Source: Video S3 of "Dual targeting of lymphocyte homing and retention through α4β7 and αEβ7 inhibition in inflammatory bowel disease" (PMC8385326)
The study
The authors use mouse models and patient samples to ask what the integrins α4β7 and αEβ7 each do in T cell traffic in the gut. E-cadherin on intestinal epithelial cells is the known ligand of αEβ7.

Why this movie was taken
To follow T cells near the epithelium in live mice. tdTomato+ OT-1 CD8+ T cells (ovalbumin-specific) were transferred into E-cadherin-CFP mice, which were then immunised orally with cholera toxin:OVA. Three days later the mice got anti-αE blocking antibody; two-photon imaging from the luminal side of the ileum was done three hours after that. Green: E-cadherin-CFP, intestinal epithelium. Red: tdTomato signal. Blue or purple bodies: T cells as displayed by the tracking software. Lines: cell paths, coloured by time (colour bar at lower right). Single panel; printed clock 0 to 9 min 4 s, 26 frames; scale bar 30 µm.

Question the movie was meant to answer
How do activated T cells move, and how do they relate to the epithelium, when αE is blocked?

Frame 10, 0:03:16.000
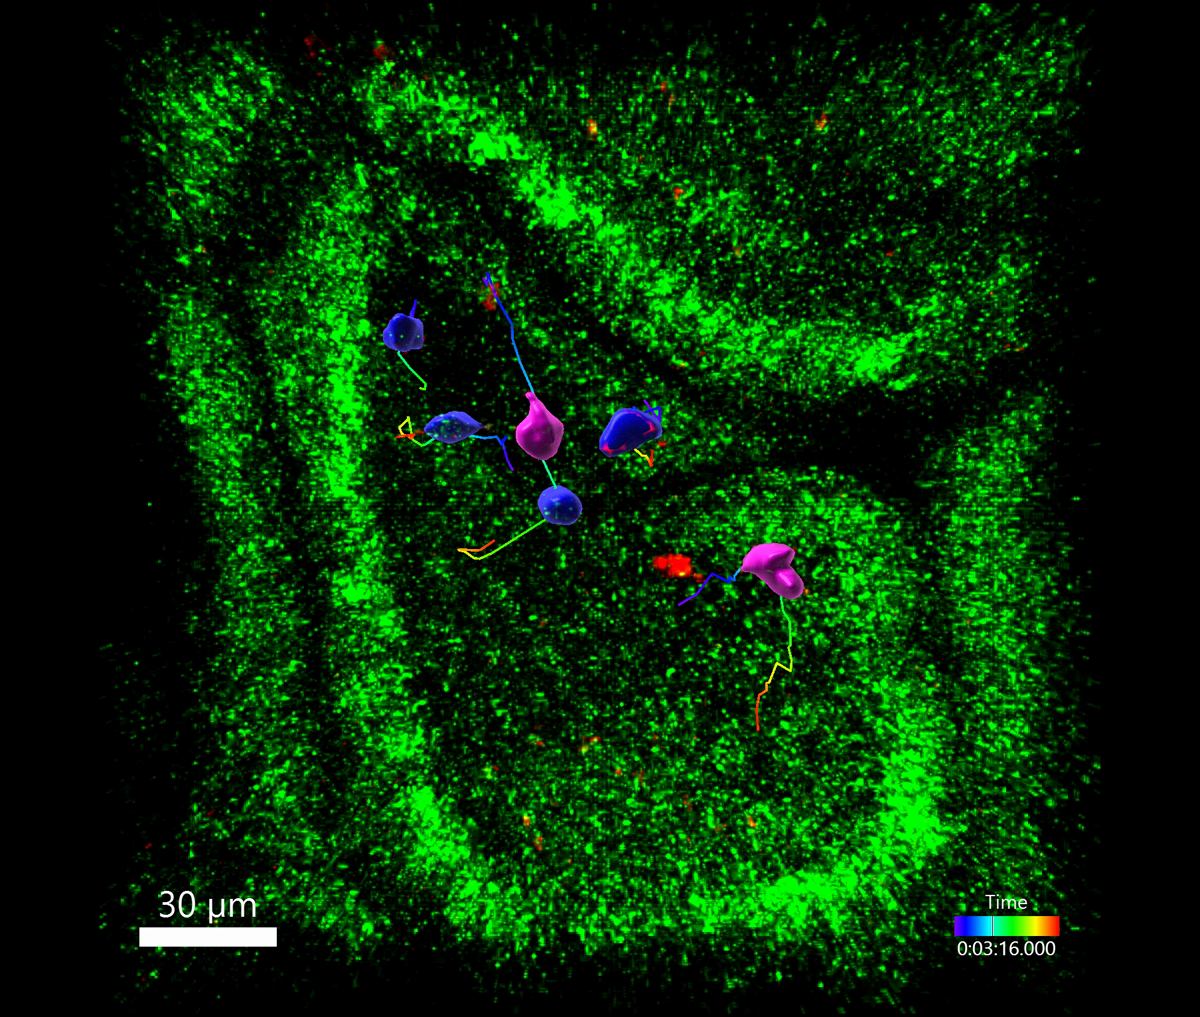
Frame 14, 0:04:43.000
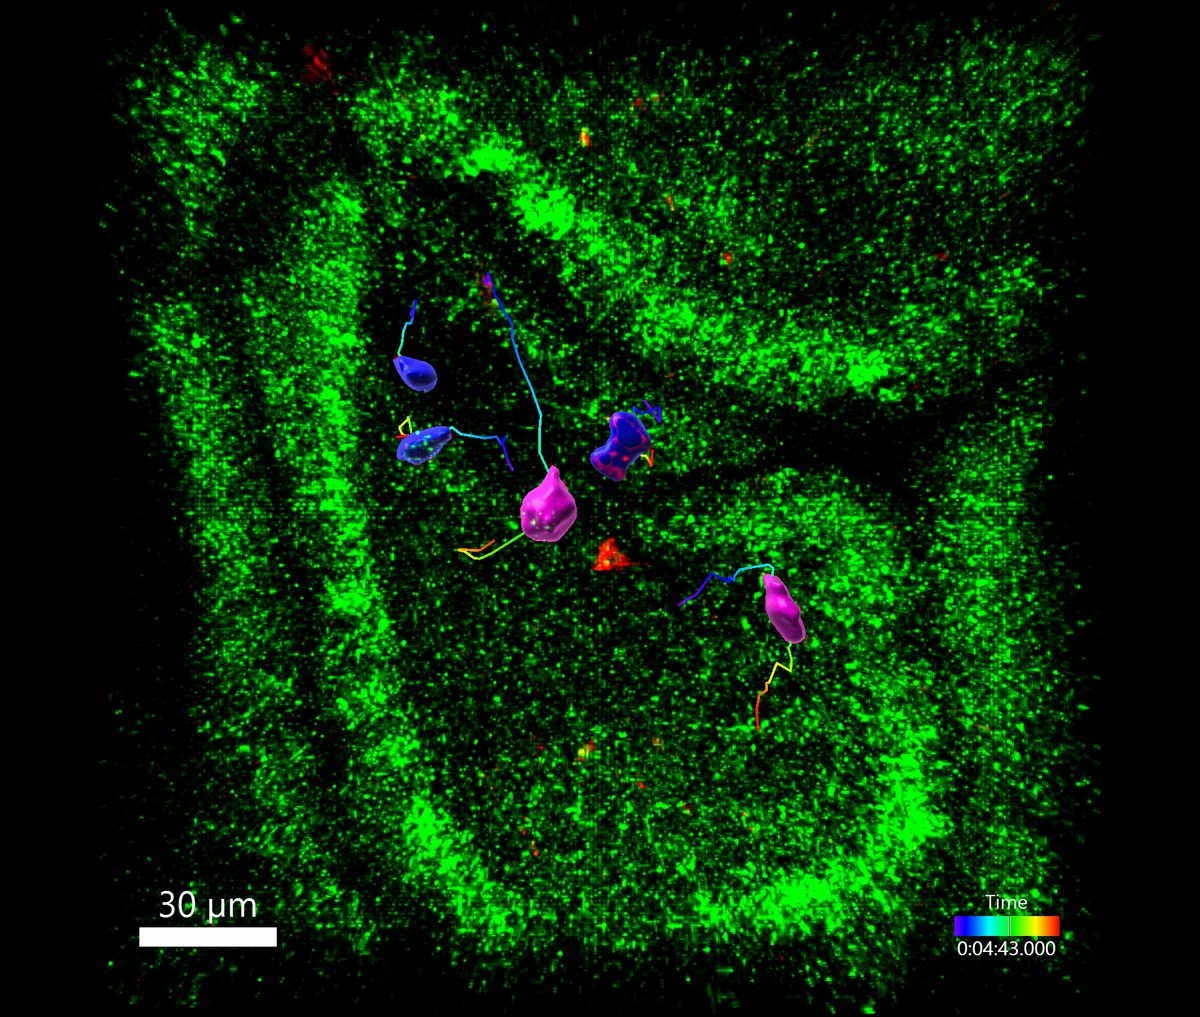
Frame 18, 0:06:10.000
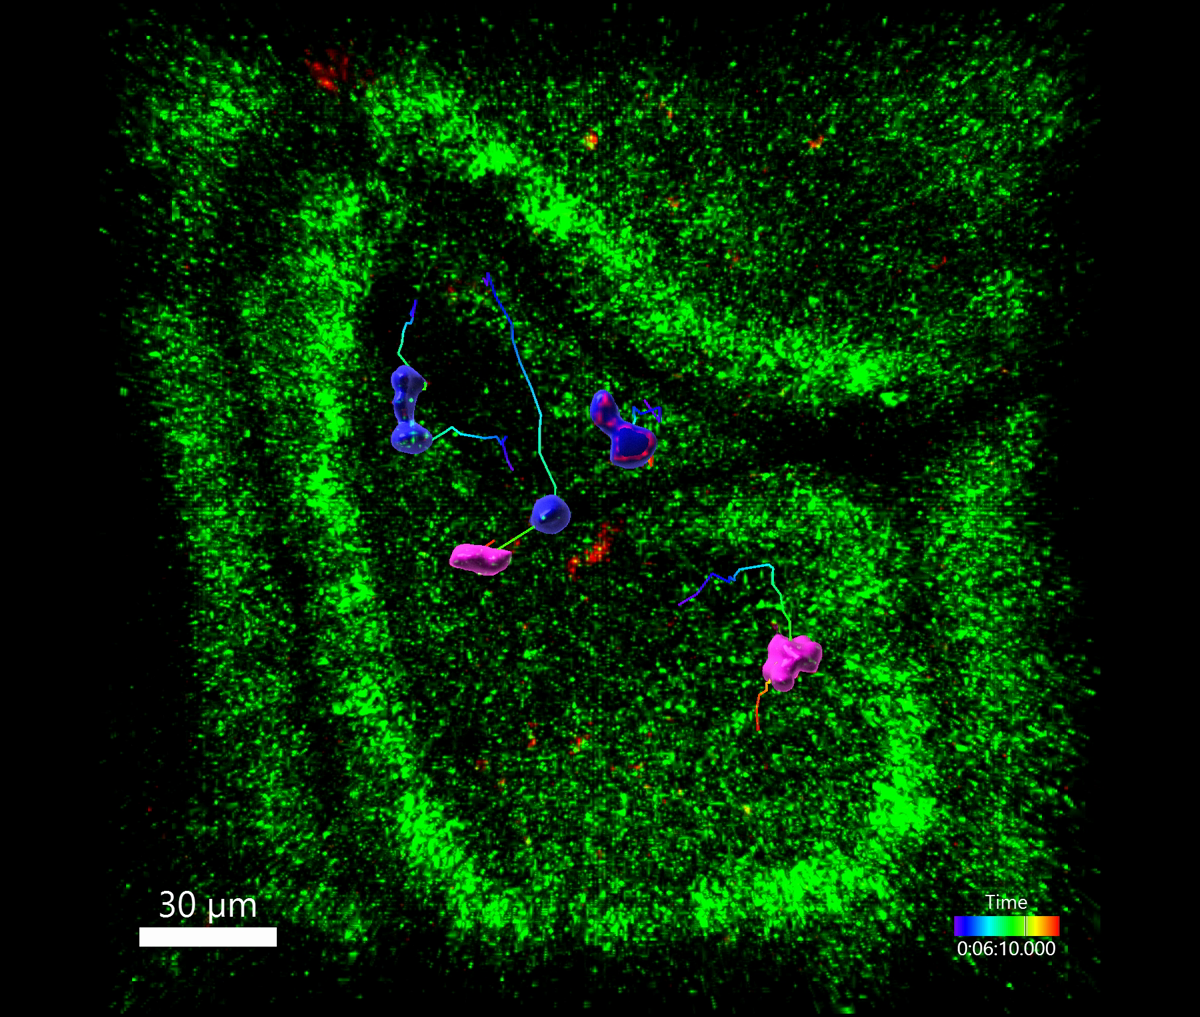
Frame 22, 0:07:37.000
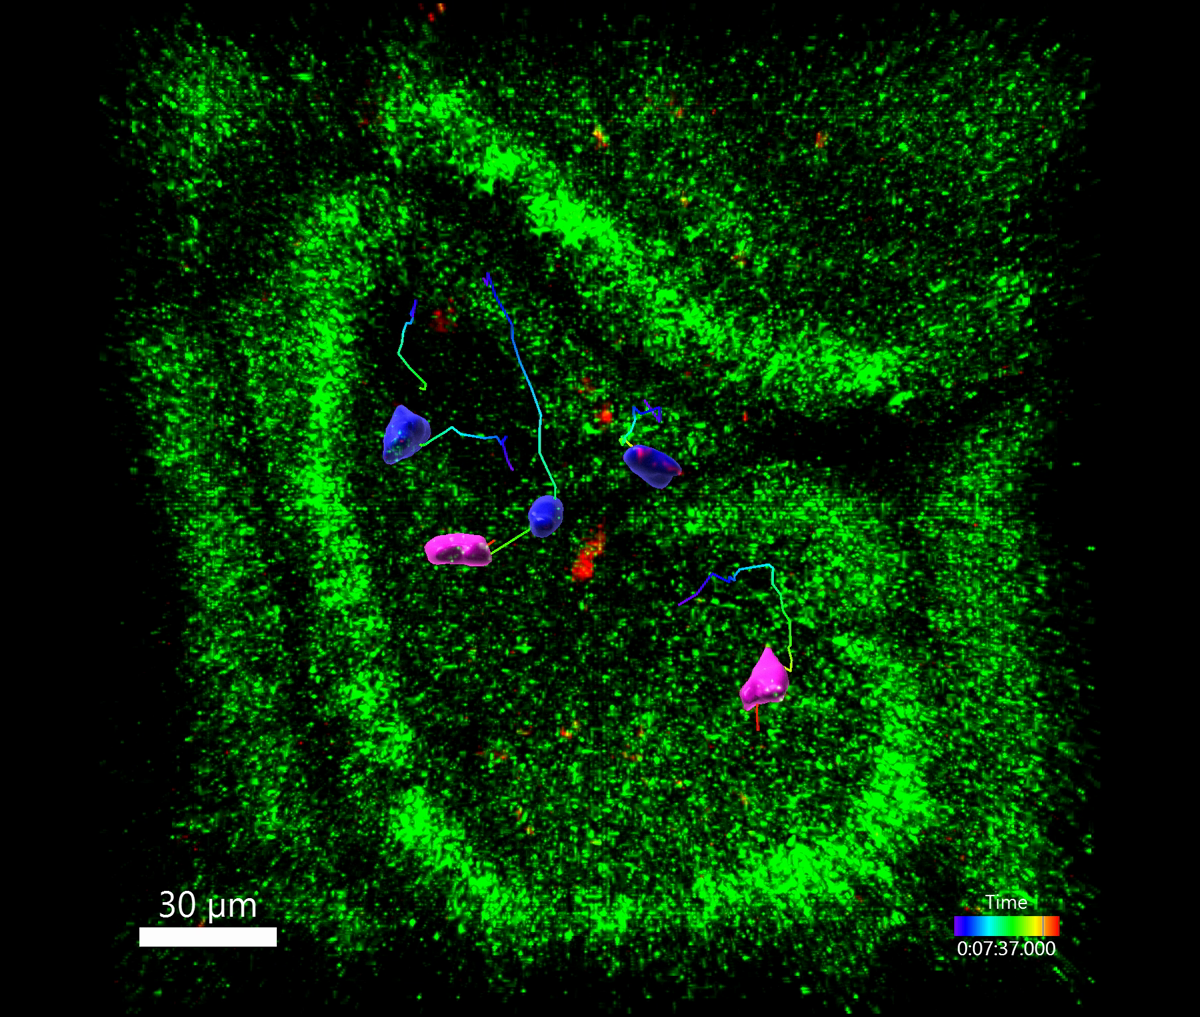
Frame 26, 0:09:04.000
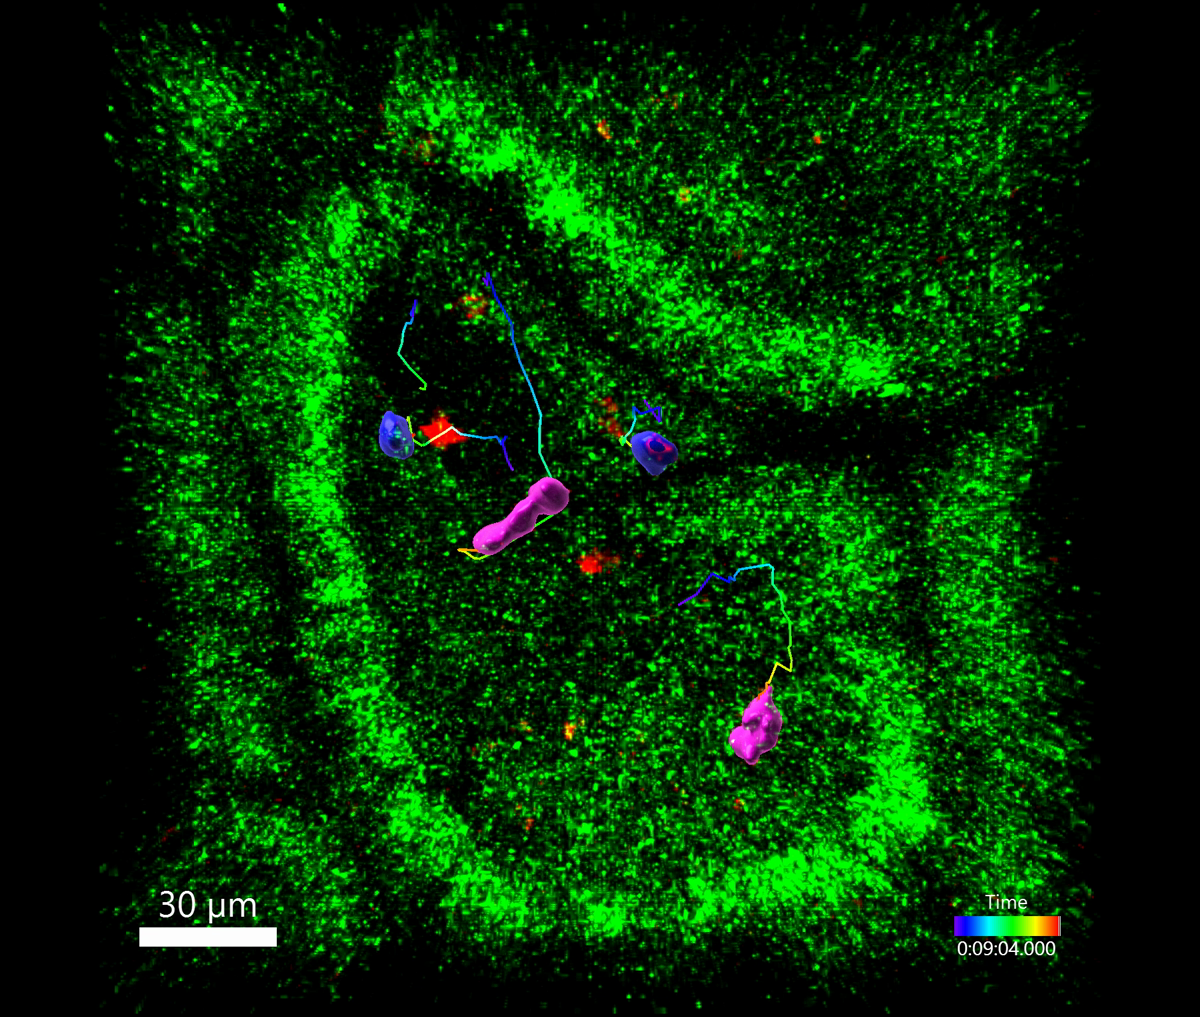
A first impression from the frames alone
A second, untracked cell also converges on the parked cell, suggesting a local hub. Seen: besides the runner, the tdTomato body that split from the fold cell crawls toward the parked cell. The gap falls from roughly 28 µm at 3:16 to roughly 11 µm at 6:10. It then stays about 11-17 µm away, changing shape from streak to compact, until 9:04. The cell that had left toward the lateral wall also comes back to the same place. So two cells from different directions stop near one stationary cell, and the software tracked only one of them. Inference: the site could hold an antigen-presenting cell, a chemokine source or a stromal niche that attracts or slows OT-1 cells independently of αE. With so few cells, chance is possible.

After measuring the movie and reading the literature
A second T cell stops near a still one
In one mouse gut villus, 2 of 6 other T cell bodies moved in toward one stationary T cell, one joining it and one stopping about 13 µm away, but cells also met elsewhere in the same villus and in the control movie, so a special meeting point is not shown.

The tests a hub needs most, distance in depth, many villi and labelled antigen-presenting cells or lymphatics, cannot be run on this rendered movie, and those that could be run do not single the parked cell out.

What is seen. A red tdTomato body leaves the merged fold object at frame 9, has no path of its own, and crawls across the villus core. Corrected for drift, its centre is 30.1 µm from the parked cell at 3:16 and 13.0 µm at 6:10, then 13-19 µm to the end. Its step speed halves, from 7.2 to 3.6 µm/min. The runner comes from 51 µm and merges with the parked cell; the cell that emerges goes out to 21.6 µm and comes back at frame 26. That return is not an independent arrival, since identities are lost in the merger. So 2 of 6 other bodies arrive at this cell in one villus.

What speaks against a hub. The untracked body never touches the parked cell in projection, heads 12-26 degrees to one side, and backs away in the last two frames. Rotating its own path gives an equally close end to the parked cell in 8-10% of directions and to some cell in 35-38%. By the same approach rule the parked cell has 2 of 6, the untracked body itself 2 of 6, four cells 1 of 6 and one cell none. Two pairs meet elsewhere: at the left side and at the fold. In the isotype movie one cell also approaches a still one, 41.6 to 12.0 µm, so approach as such does not need αE blockade. On the other side, only 5.7% of random core points end as near the body, but the target was picked after seeing the result.

What is inferred. I favour chance meeting and a normal pause, about 65%. A niche or chemokine source remains possible, as does a shared lacteal: the paper's Fig. 4 shows more OT-1 cells in lacteals after anti-αE, but nothing in this movie marks one. Depth by green overlay was inconclusive.

What is known. The paper reports contact with epithelium, maximum speed and track length, and I found no cell-to-cell convergence in the passages, figures or supplement text I read. Killer T cell swarming, integrin-dependent clusters and confinement at dendritic-cell clusters are published in other tissues. Only the setting is new, from one movie.

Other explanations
1. Local hub (antigen-presenting cell, chemokine or stromal niche), about 15%. Seen for: 2 of 6 bodies arrive, one return, slowing. Against: no contact by the untracked body, heading 12-26 degrees off, late retreat, tie in the per-cell count, meetings elsewhere. Cause untested; no such cell is labelled. 2. A shared structure (central lacteal or vessel) that guides cells independently, about 12%. For: Fig. 4C-D shows more OT-1 cells in LYVE-1+ lacteals after anti-αE. Untested: no lymphatic label here. 3. Closeness only in projection, about 8% as the main cause, not excluded for the untracked body. The green-overlay cue (parked 0.33 of background, early runner 0.01, red body 3-16% of its pixels) is inconclusive because surfaces and volume are drawn differently. The runner and parked cell share one surface, which supports closeness in depth for that pair only. 4. Drift as cause of the approach: rejected. Identity swap at mergers: possible.

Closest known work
Nearest for the mechanism, PMC7669268 (opened, passages): OT-1 killer T cells recruit one another to antigen sites through CCL3/CCL4; same cells and idea, but tumouroids, many cells and a directional statistic. PMC3606384 (opened, passages): in influenza-infected lung, effector CD8 cells are confined near labelled dendritic-cell clusters at day 6; the known form of the proposed hub, in another organ. PMC6143661 (opened, passages): activated CD8 cells form LFA-1/ICAM-1 clusters of four or more in tumours that limit egress; here at most two or three cells are close. PMC9477741 (abstract only): villus ILC3s are immotile at rest and patrol in inflammation; same place, different cell. What is left as new is only the place and setting: two OT-1 cells approaching one still cell in the villus core under αE blockade, in one movie. Searches cover titles and abstracts of open papers only.

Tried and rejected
Against the hub: rotation test 8-10% for the parked cell, 35-38% for any cell; per-cell count 2 of 6 for parked, tied with the untracked body; isotype approach. Mildly for it: random core points (5.7% as near at the end; 6.5% as much approach from frame 10, 19% from frame 9). Inconclusive: depth by green overlay; wall-limited rotation, as no rotation was excluded. Cannot be run from a rendered movie: 3D distance, full tracking of all bodies, many villi, labelled lacteal or antigen-presenting cells, no-OVA mice. Corrected since the first version: "three visits" is two independent arrivals, and the "sixfold" slowing is twofold by step speed.

